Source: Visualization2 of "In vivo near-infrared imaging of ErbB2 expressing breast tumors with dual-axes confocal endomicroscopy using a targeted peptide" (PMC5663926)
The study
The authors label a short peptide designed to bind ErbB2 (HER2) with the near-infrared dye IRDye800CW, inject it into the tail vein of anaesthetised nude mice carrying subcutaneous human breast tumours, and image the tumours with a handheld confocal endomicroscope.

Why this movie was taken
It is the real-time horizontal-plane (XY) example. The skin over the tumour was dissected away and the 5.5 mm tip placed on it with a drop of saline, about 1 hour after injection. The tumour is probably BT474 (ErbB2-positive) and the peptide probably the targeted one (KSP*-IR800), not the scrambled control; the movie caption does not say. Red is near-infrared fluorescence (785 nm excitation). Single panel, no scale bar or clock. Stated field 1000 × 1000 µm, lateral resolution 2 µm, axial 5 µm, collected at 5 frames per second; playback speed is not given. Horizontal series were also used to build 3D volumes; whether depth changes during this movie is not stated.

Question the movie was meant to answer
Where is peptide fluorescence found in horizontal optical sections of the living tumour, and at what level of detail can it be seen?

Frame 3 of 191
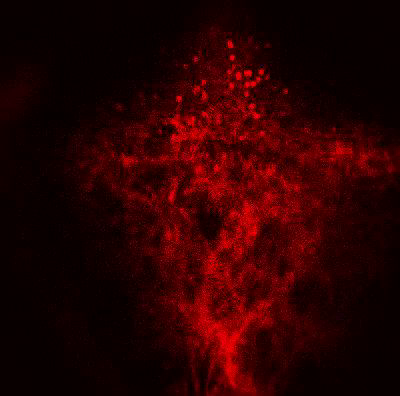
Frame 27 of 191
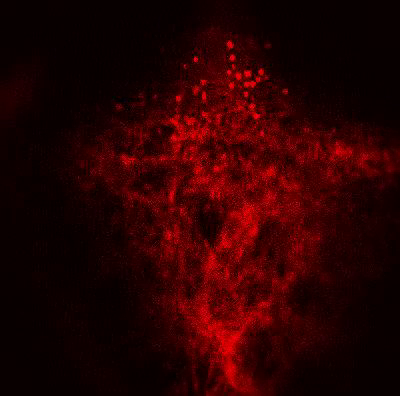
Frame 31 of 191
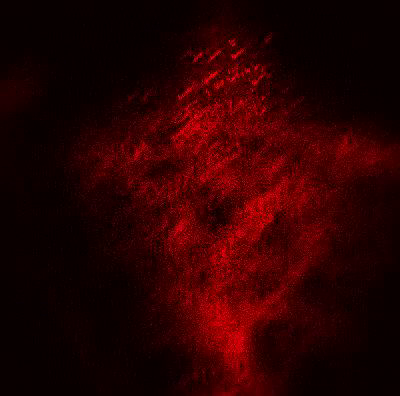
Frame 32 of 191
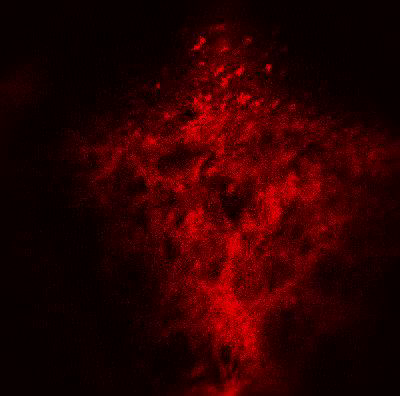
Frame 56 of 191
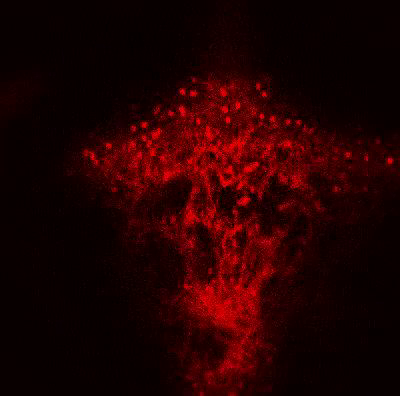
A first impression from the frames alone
The brightest cells are scattered, similar-sized and filled, a pattern more like a host-cell layer than packed ErbB2-positive tumour epithelium. The frames show round bodies about 12-18 µm across, often separated by dark gaps and without visible rims, concentrated in one layer and sparse in deeper planes. Established knowledge: BT474 cells grow in cohesive nests with ErbB2 mainly in the plasma membrane, whereas the connective tissue around a xenograft contains macrophages and mast cells. Inference: much of the most cell-like signal could be dye-peptide in phagocytes or other capsule cells, which would matter for a targeting claim. The coarse display could hide rims, and separated tumour cells at an edge remain possible.

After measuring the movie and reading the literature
Brightest cell-like bodies lie near tumour surface
In one imaged tumour volume, the sharpest cell-like signal from a HER2-seeking dye-peptide comes from small separate bodies that lie shallower than the main, more diffuse glow, and nothing in the paper shows whether they are cancer cells, mouse host cells or injured cells.

The movie shows horizontal optical sections through a living human breast tumour in a mouse, about an hour after injection of a near-infrared peptide designed to bind HER2. The first reader suspected that the most cell-like bright bodies are mouse host cells. Identity cannot be tested here: there is no cell marker, viability dye or control-peptide movie.

The bodies themselves are real. In a nearly still stretch, 75-85% of the 40 brightest recur at the same place, against 2.5-5% by chance. They are 12-14.5 um wide if the stated field is right, and 33-41 um apart in body-rich planes. They fall from 54-82 per early frame to 23-25 in the poorest planes, though mean signal there is similar.

The other two movies show bodies coating the surface above a smoother glow. In Visualization1, bodies were shallower than the signal in 28 of 28 slices. Those slices come from one volume, so this is one case. The excess also depends on the detector: 77% of bodies lie in the upper half of the measured depth when they must exceed their surroundings by a ratio, but only 60% with an absolute contrast. Pasting synthetic bodies into the slices showed that missed detection does not explain it, but that test does not imitate scattering, and contrast does fall with depth. An initial crude detector showed no excess at all.

Two of the reader's arguments fail. Bodies are not concentrated at the outline of the horizontal frames. Missing rims prove little, because small membrane-stained shells would look filled at plausible blur.

Three causes remain open. Host capsule cells fit the small size compared with packed BT474 cells, judged by eye, and a macrophage-rich capsule is known with another probe. Shallow BT474 cells fit the peptide's binding and its twofold excess over scrambled peptide and over an ErbB2-negative tumour. Injured cells fit the known binding of this dye to broken cells, and the fresh dissection of the surface. I put these at 0.35, 0.35 and 0.22.

The paper shows the pattern without remarking on it and reads all signal as tumour uptake. Its cell-level evidence uses peptide applied to sections; its in vivo controls are whole-tumour values, where controls also rise somewhat. Uptake of probes by host or dead cells is already known, so at most this is a new instance. A scrambled-peptide volume, a viability dye, and F4/80 with human ErbB2 staining of the same surface would decide.

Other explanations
1. ErbB2-positive BT474 cells near the edge, seen more sharply because they are shallow: about 0.35, equal to host cells on present evidence. For: the peptide binds BT474 in vitro and on sections; S7E shows loosely set cells; rims of small cells would be blurred; contrast falls with depth; twofold targeted excess. Against: size and spacing mismatch, by eye; strands stay narrow, 5-5.5 px, where bodies fall about threefold.
2. Injured or dead surface cells binding the dye itself: about 0.22. For: 800CW and small conjugates bind cytoplasmic proteins of cells with broken membranes and receptor block does not remove it; this conjugate is 2.33 kDa; skin was dissected off this surface. Against: no viability stain; even cover over the shell is not an obvious wound pattern; injury timing relative to circulating dye is unknown.
3. Other (mast cells, vessels cut across, scanner or compression artefact): about 0.08. Pure artefact is unlikely: bodies persist and appear in vertical views.

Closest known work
Nearest, opened in passages: PMC2779447. Xenograft intravital imaging; a protease-sensor probe collects in macrophages, densest in the capsule, as a ring and thin palisade; antibody also bound some macrophages. Same: probe-holding cells near a xenograft surface. Differs: other probe, tumour, time; cells identified there, not here.
PMC8110618, opened in passages: IRDye800CW-octreotate binds dead cells, not blocked by unlabelled ligand. Same dye and conjugate class; necrosis, not surface bodies.
PMC4770755, opened in passages: 800CW and 800CW-EGF bind cytoplasmic proteins of dead cells.
PMC5118792, not opened, abstract opening only: EGFR endomicroscopy from a similar approach.
Left as new: only the unremarked depth pattern of bodies for this peptide in one volume.

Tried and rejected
Unselective detector gave no surface excess; replaced by contrast-based ones. The ratio detector is biased against the bright deep band, shown by synthetic bodies; with the absolute detector the excess shrinks from 77% to 60% in the upper half. Margin enrichment: not supported. Missing rims as proof of filled cells: rejected. Blur as sole cause of fewer deep bodies: partly contributes, not excluded. Searches on HER2 probes and KSPNPRF gave nothing on identity.

